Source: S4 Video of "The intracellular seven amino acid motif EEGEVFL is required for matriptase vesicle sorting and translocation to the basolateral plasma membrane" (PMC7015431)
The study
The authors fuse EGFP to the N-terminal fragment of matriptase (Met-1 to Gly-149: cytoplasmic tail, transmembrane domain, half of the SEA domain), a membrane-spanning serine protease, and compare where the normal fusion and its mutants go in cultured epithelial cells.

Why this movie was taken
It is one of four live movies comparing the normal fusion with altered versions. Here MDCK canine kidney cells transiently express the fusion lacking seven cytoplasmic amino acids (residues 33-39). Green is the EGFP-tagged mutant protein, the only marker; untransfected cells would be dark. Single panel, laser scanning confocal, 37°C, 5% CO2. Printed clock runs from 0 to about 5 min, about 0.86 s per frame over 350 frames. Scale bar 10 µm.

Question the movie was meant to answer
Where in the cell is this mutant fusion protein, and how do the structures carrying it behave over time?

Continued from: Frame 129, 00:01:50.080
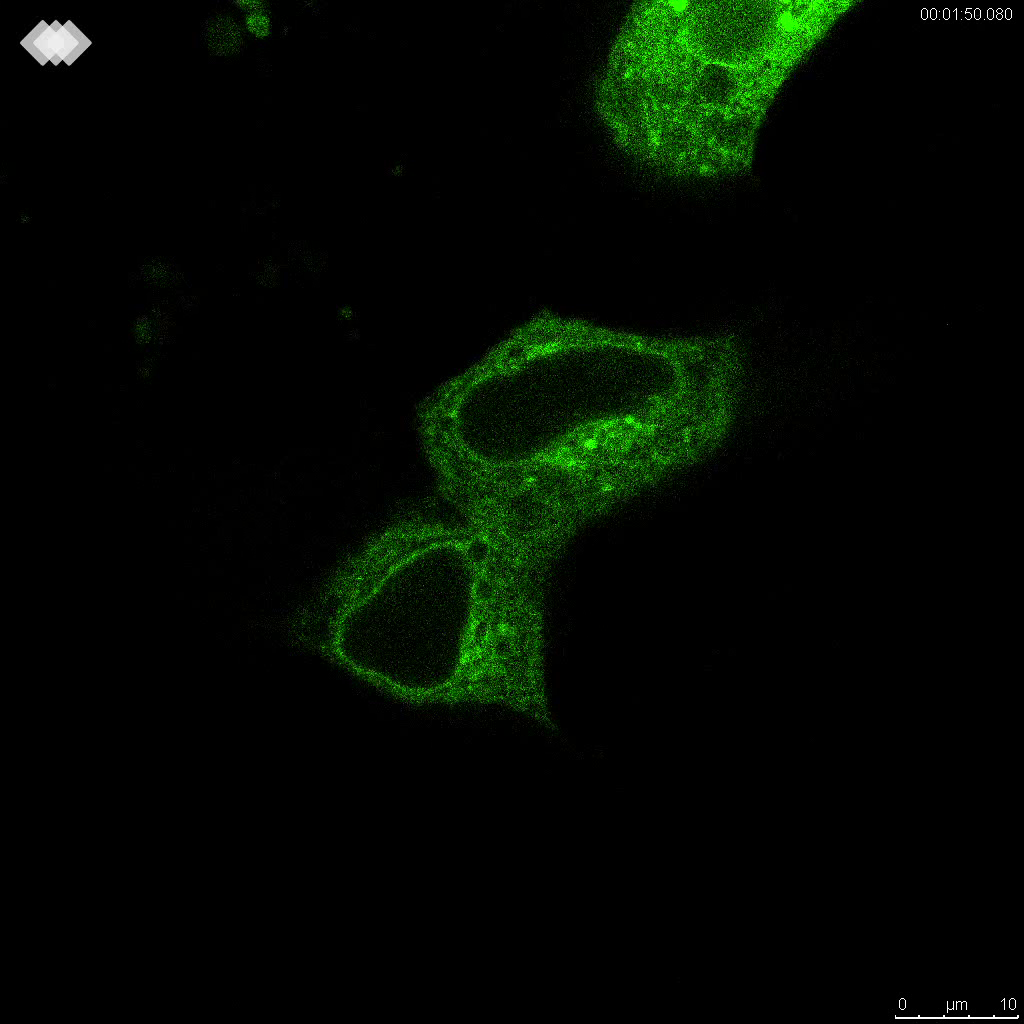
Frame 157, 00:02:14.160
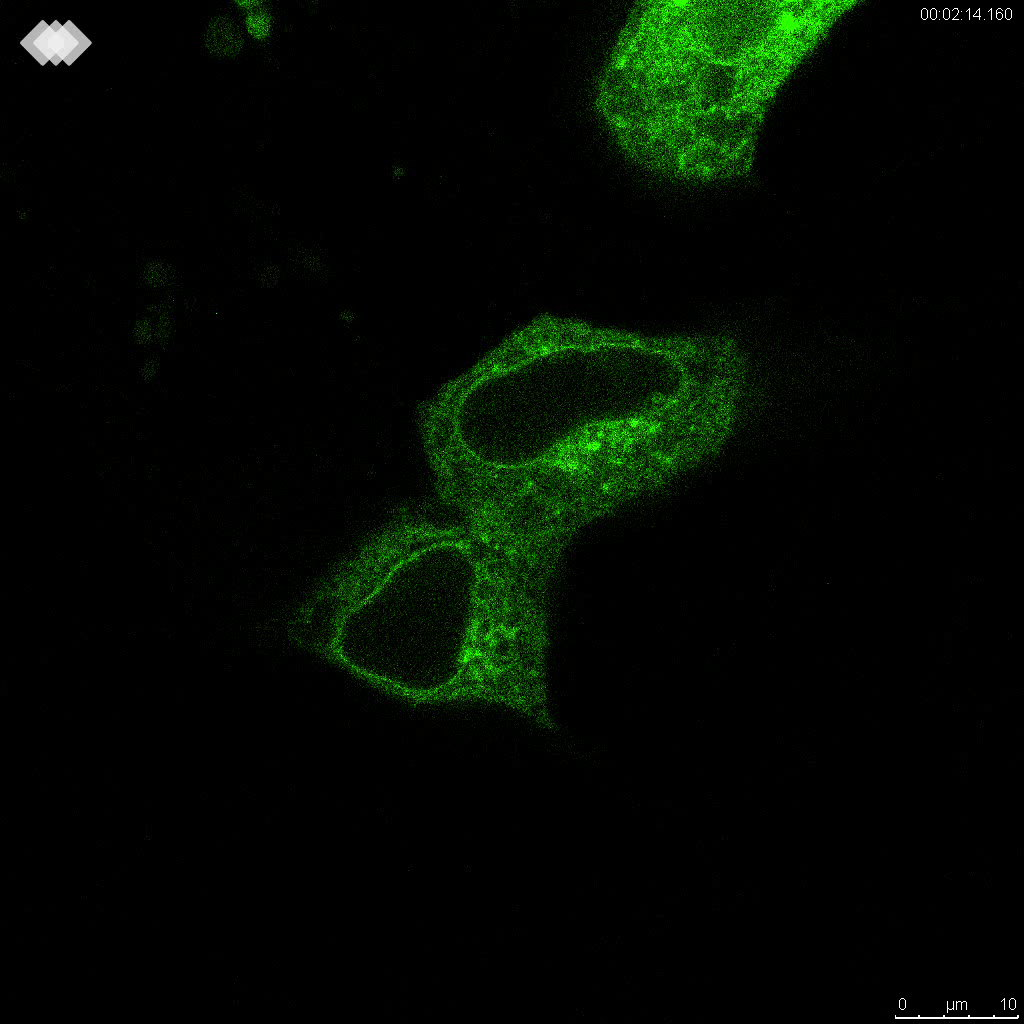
The mutant fusion remains in the ER and nuclear envelope, and some of its compact carriers now prove long-lived. The two brightest puncta in the upper nucleus's concavity last the full 24 s and drift by less than about 0.5 µm, while fainter ones line up beside them along the envelope near 2 min and then blur into the patch. Such persistence fits organelles or Golgi-associated clusters held in place, probably by the cytoskeleton or contact with other membranes. A separate punctum at the opposite end of this nucleus behaves differently: it brightens by 1 min 58 s, dims and is gone by about 2 min 6 s without visible travel, so it probably passed through the section.

The intranuclear spot is joined to the far end of the envelope as a small inward lobe until about 2 min 6 s, then stands apart by 2 min 14 s as a tiny ring at the same place. Since the spot itself doesn't move, this looks like one infolding cut first near its mouth and then deeper in, which strengthens that interpretation. The strongly expressing cell's nuclear profile is broadest near 2 min and smaller by 2 min 14 s, as a returning section height would make it, while its larger dark compartment persists. No surface line forms.

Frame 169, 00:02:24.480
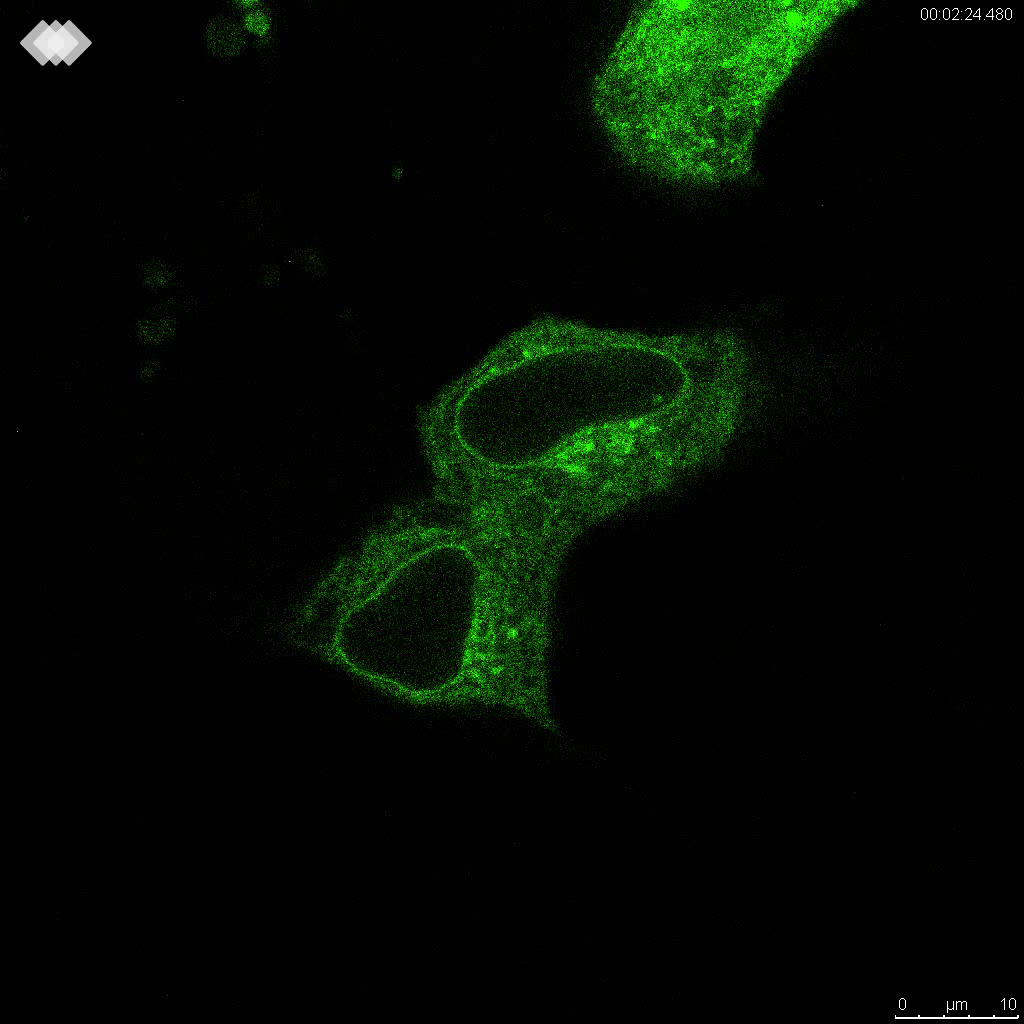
The mutant fusion keeps its ER and nuclear-envelope distribution over these 10 s, while the optical section shifts to another height. The strongly expressing cell loses both the lower end of its nuclear profile and the roughly 3 µm dark compartment, as ER signal fills that area. The upper nucleus's rim meanwhile sharpens, so a focus shift explains this better than a vacuole collapsing. The intranuclear spot stays where it was and its separation from the rim becomes clearer, as expected if an envelope infolding is cut beyond its connection.

In the concavity, the two long-lived puncta are still present at the end, each within about 0.5 µm of its earlier place, while the membranes around them resolve into broader clumps and short strands. These are probably parts of the same cluster lying at this height. A smaller punctum beside one of them is distinct at about 2 min 16–19 s and gone by 2 min 21 s; it may have joined its larger neighbour or left the section. Puncta above the upper nucleus and about 3 µm from the lower one become distinct by 2 min 19–21 s, then barely move, again like tethered organelles. No surface line forms.

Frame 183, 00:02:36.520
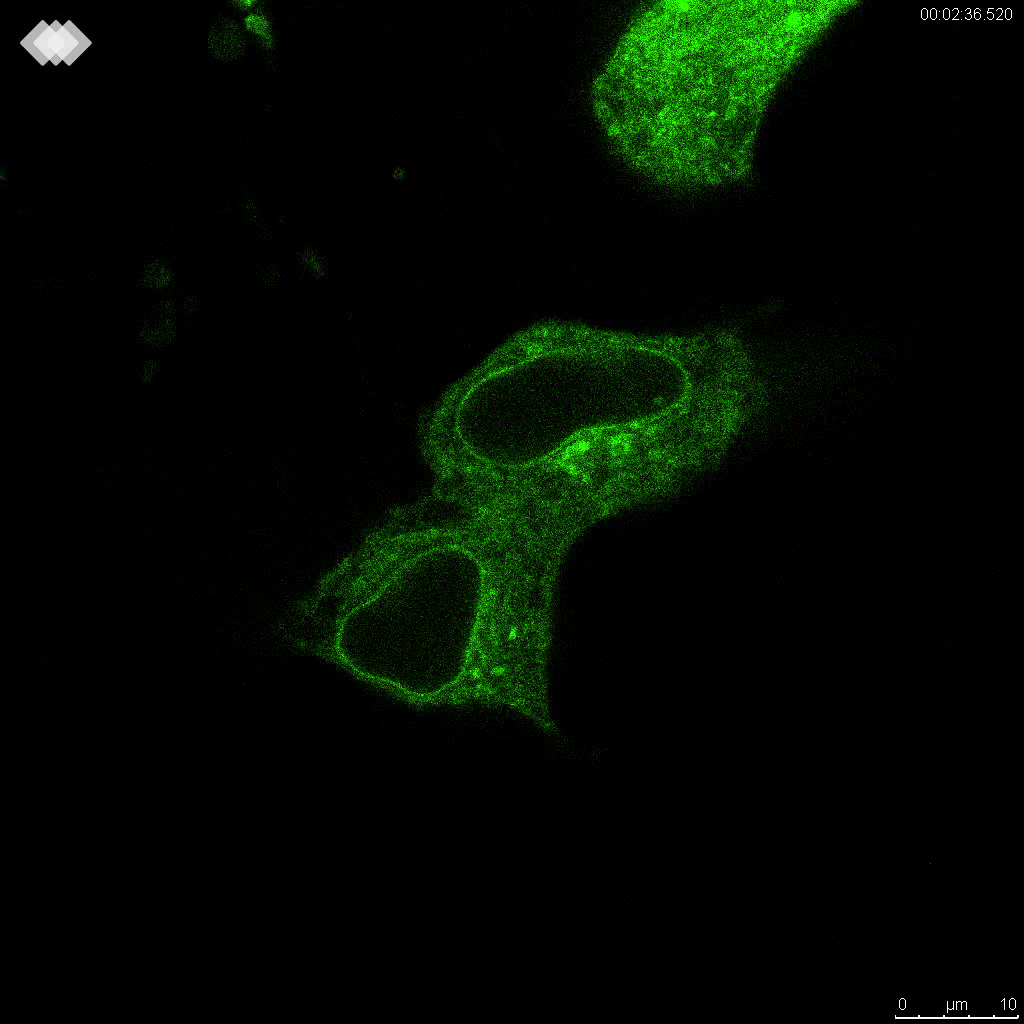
The mutant fusion remains mainly in the ER and nuclear envelope over these 12 s, and the membranes in the upper nucleus's concavity now show two distinct parts. The long-lived body keeps its place at the head of a V-shaped strand close to the envelope, and a second cluster about 3 µm farther along stays separate. A similar strand was in view near 1 min 20 s, so this looks like the same structure, possibly two linked Golgi elements, cut again at about the same height. The strongly expressing cell's nuclear profile disappears completely over the same seconds, so the section is still moving and the clearer outline need not mean that membranes are gathering. The sharp nuclear rim and intranuclear spot fit this height too. The punctum on the envelope dims in place.

The carriers differ in persistence. The punctum about 3 µm from the lower nucleus brightens but holds its position for the whole interval, strengthening the case for tethering. The one above the upper nucleus stays distinct until about 2 min 30 s, then dims into a more diffuse patch, perhaps by leaving the section or joining nearby membrane. No long run or continuous surface line appears.

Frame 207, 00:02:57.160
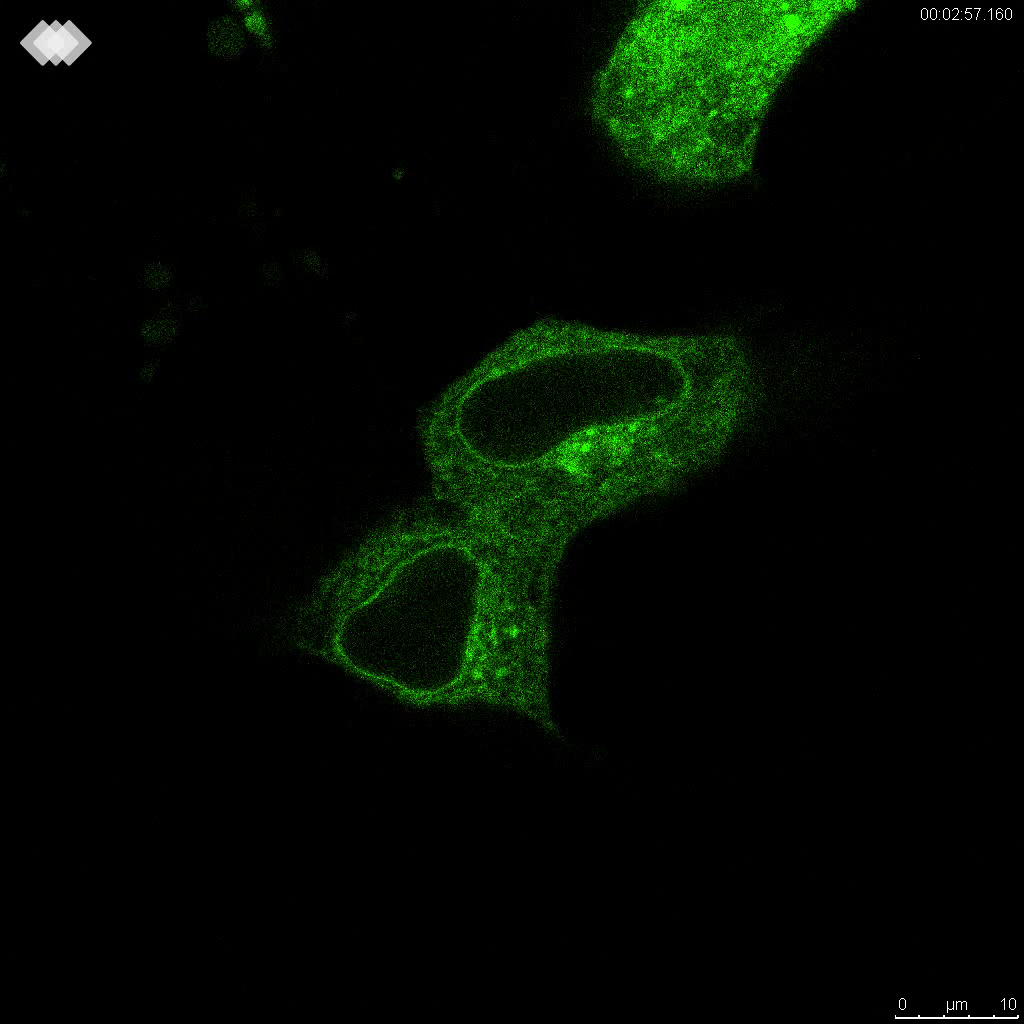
The mutant fusion stays in the ER and nuclear envelope over these 20 s, while the membranes in the upper nucleus's concavity return to an earlier appearance. The V-shaped strand and separate cluster stay visible to about 2 min 53 s; then the gap between them fills, and by 2 min 57 s one broader patch with several puncta hugs the concave envelope. The punctum on the envelope fades and comes back at nearly the same site. The patch now resembles its form at 2 min 24 s more than that at 2 min 36 s, so the section has probably swung past one height and come back. Anchored Golgi elements or clustered vesicles with depth would look like this without spreading or regrouping.

Beside the lower nucleus, the punctum about 3 µm from the envelope has now held its position for more than 35 s. More puncta stand out between it and the nucleus by the end. They may be a local gathering of endosomes or Golgi-derived membranes, but the same change in height could reveal them, as it may the rimmed dark compartment, 3–4 µm across, now clear near the strongly expressing cell's tip. No long run or continuous surface line appears.

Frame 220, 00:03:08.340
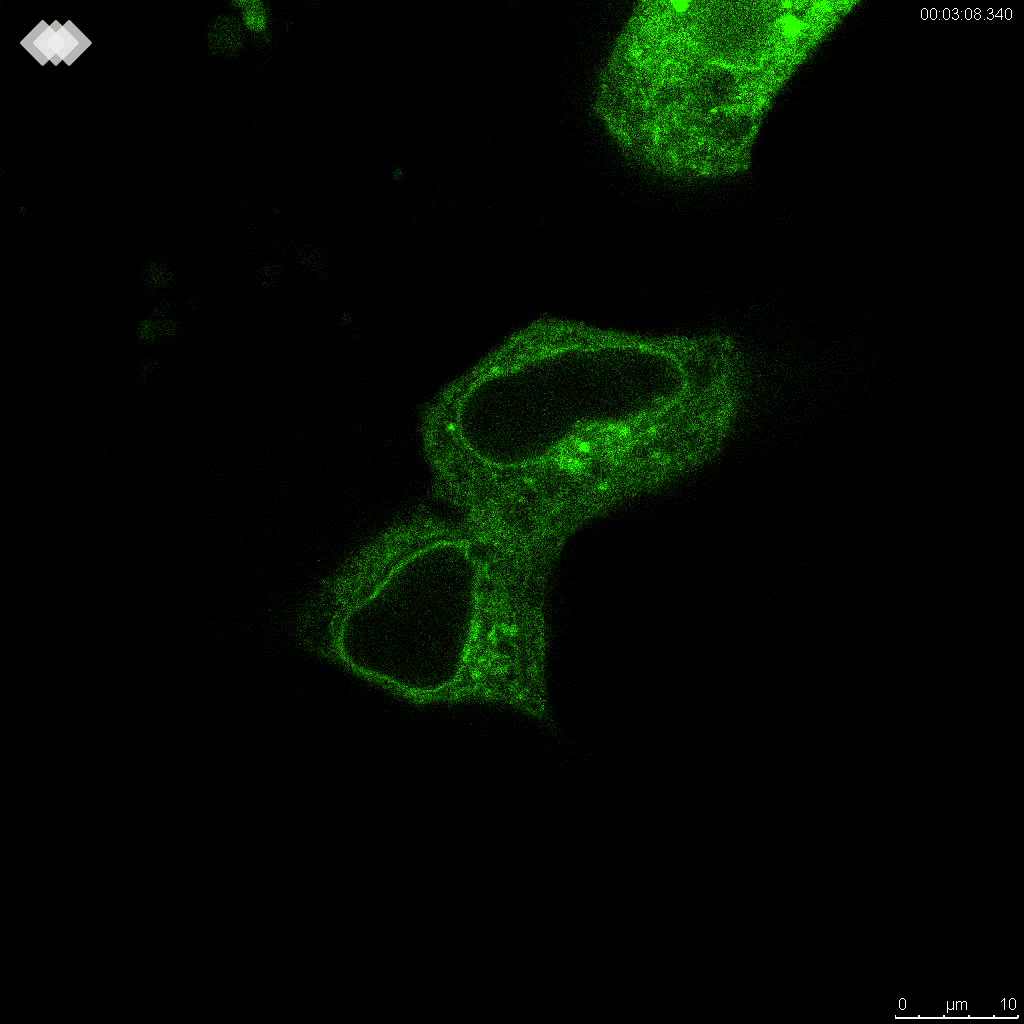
The mutant fusion remains mainly in the ER and nuclear envelope over these 11 s, while individual small membranes stand out from it and stay put. In the upper nucleus's concavity, one compact body is distinct by about 3 min 0 s and holds its position to the end as the strand and clumps around it blur. It is probably a Golgi element or an anchored organelle. At the opposite end of this nucleus, a punctum less than 1 µm outside the envelope goes from faint to bright by about 3 min 2 s and then barely moves. One brightened about 1 µm from this site near 2 min, when the section stood at a similar height, so it more probably came into the section than gathered cargo or travelled in.

Beside the lower nucleus, the long-held punctum gives way to a short, curved strand bordering a small dark compartment. The same pairing was in view at about 34 s and 1 min 46 s, so this is probably a neighbouring membrane at another height rather than puncta joining up. The strongly expressing cell's nuclear profile reappears, as expected of the same shift. No long run or continuous surface line appears.

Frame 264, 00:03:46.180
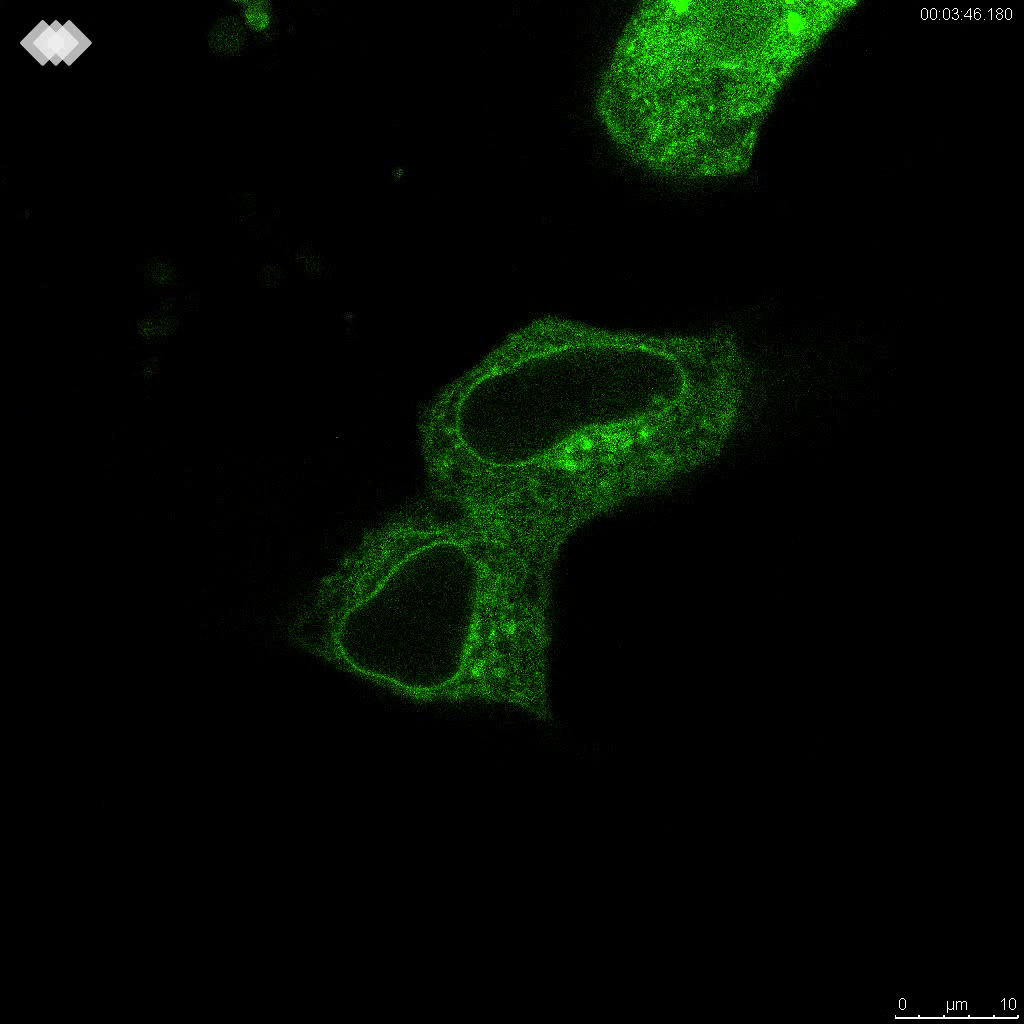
The mutant fusion stays in the ER and nuclear envelope over these 38 s, and its compact carriers prove long-lived but confined. The body in the upper nucleus's concavity has now stood out for about 46 s with only slight drift, while fainter clumps farther along the envelope change around it, which fits an anchored Golgi element or organelle.

At the opposite end of that nucleus, the punctum beside the envelope is brightest near 3 min 26 s, dims from about 3 min 33 s and is nearly lost by the end. One on the outer side of the concavity patch fades at about 3 min 45 s, again without visible travel. The far nuclear rim blurs and then sharpens again over the interval, as the section swings out and back, so both have probably left the section; cargo loss isn't excluded.

Beside the lower nucleus, the curved strand gives way to separate puncta, including one back at the site about 3 µm from the envelope. The strand and the punctum have therefore probably coexisted at different heights. The strongly expressing cell shows finer ER strands, probably through the same focus shift. No continuous surface line forms.

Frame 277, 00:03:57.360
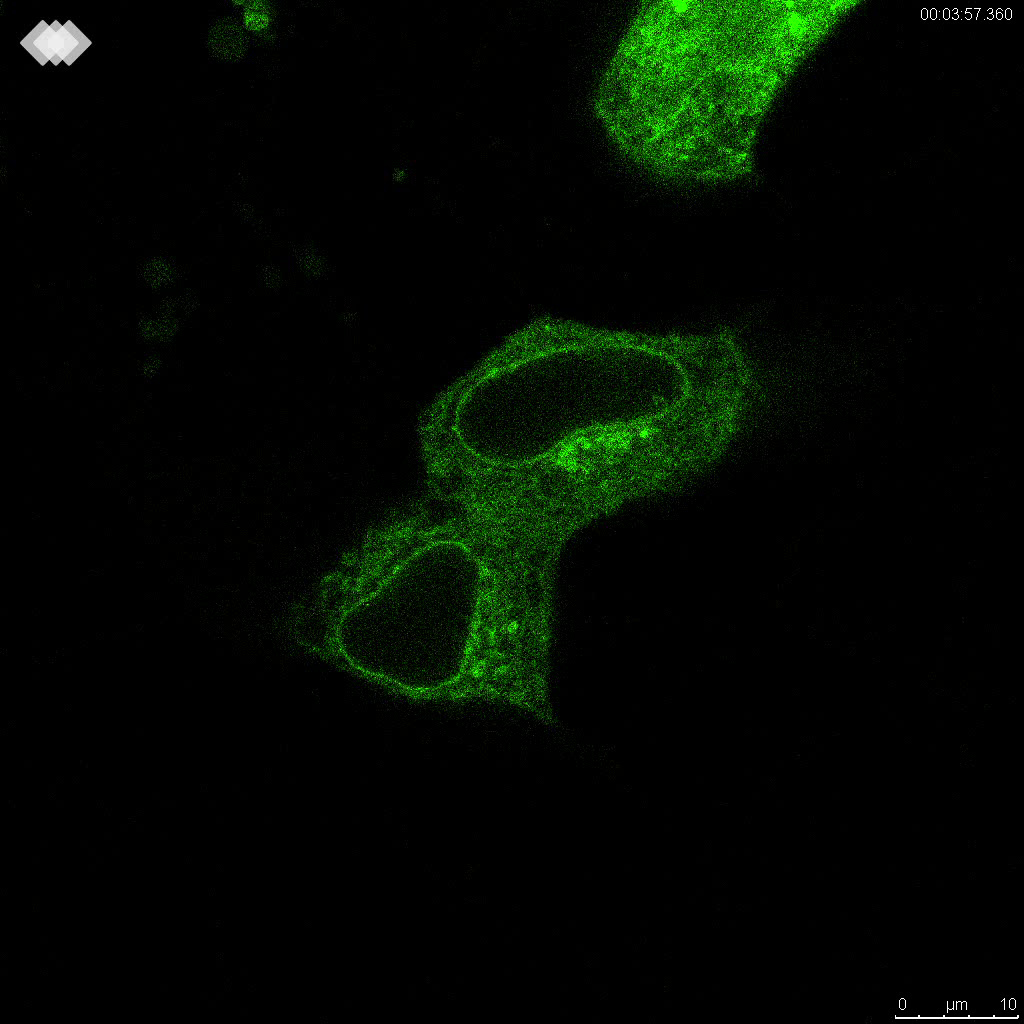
The mutant fusion stays in the ER and nuclear envelope over these 11 s, while the membranes in the upper nucleus's concavity show a new outline. A C-shaped strand about 3 µm long becomes clear around the long-lived body, which looks smaller beside it but stays in place to the end. A separate, finer-grained cluster lies farther along the envelope. This two-part arrangement recalls the V-shaped strand and second cluster near 2 min 36 s, so it is probably the same Golgi-like structure, somewhat reshaped since then. A smaller punctum at the patch's far end keeps its place and brightness throughout, so the surrounding cluster is still anchored.

A focus shift probably brings the strand into view: the infolding at the far end of the upper nucleus separates from the rim and again looks like a tiny ring, and ER signal fills the strongly expressing cell's nuclear profile. Small rimmed compartments, 1–2 µm wide, also become clearer on the outer side of the lower nucleus, probably ER around unlabelled organelles.

The punctum about 3 µm from the lower nucleus's envelope holds still, again suggesting tethering. No continuous surface line forms.

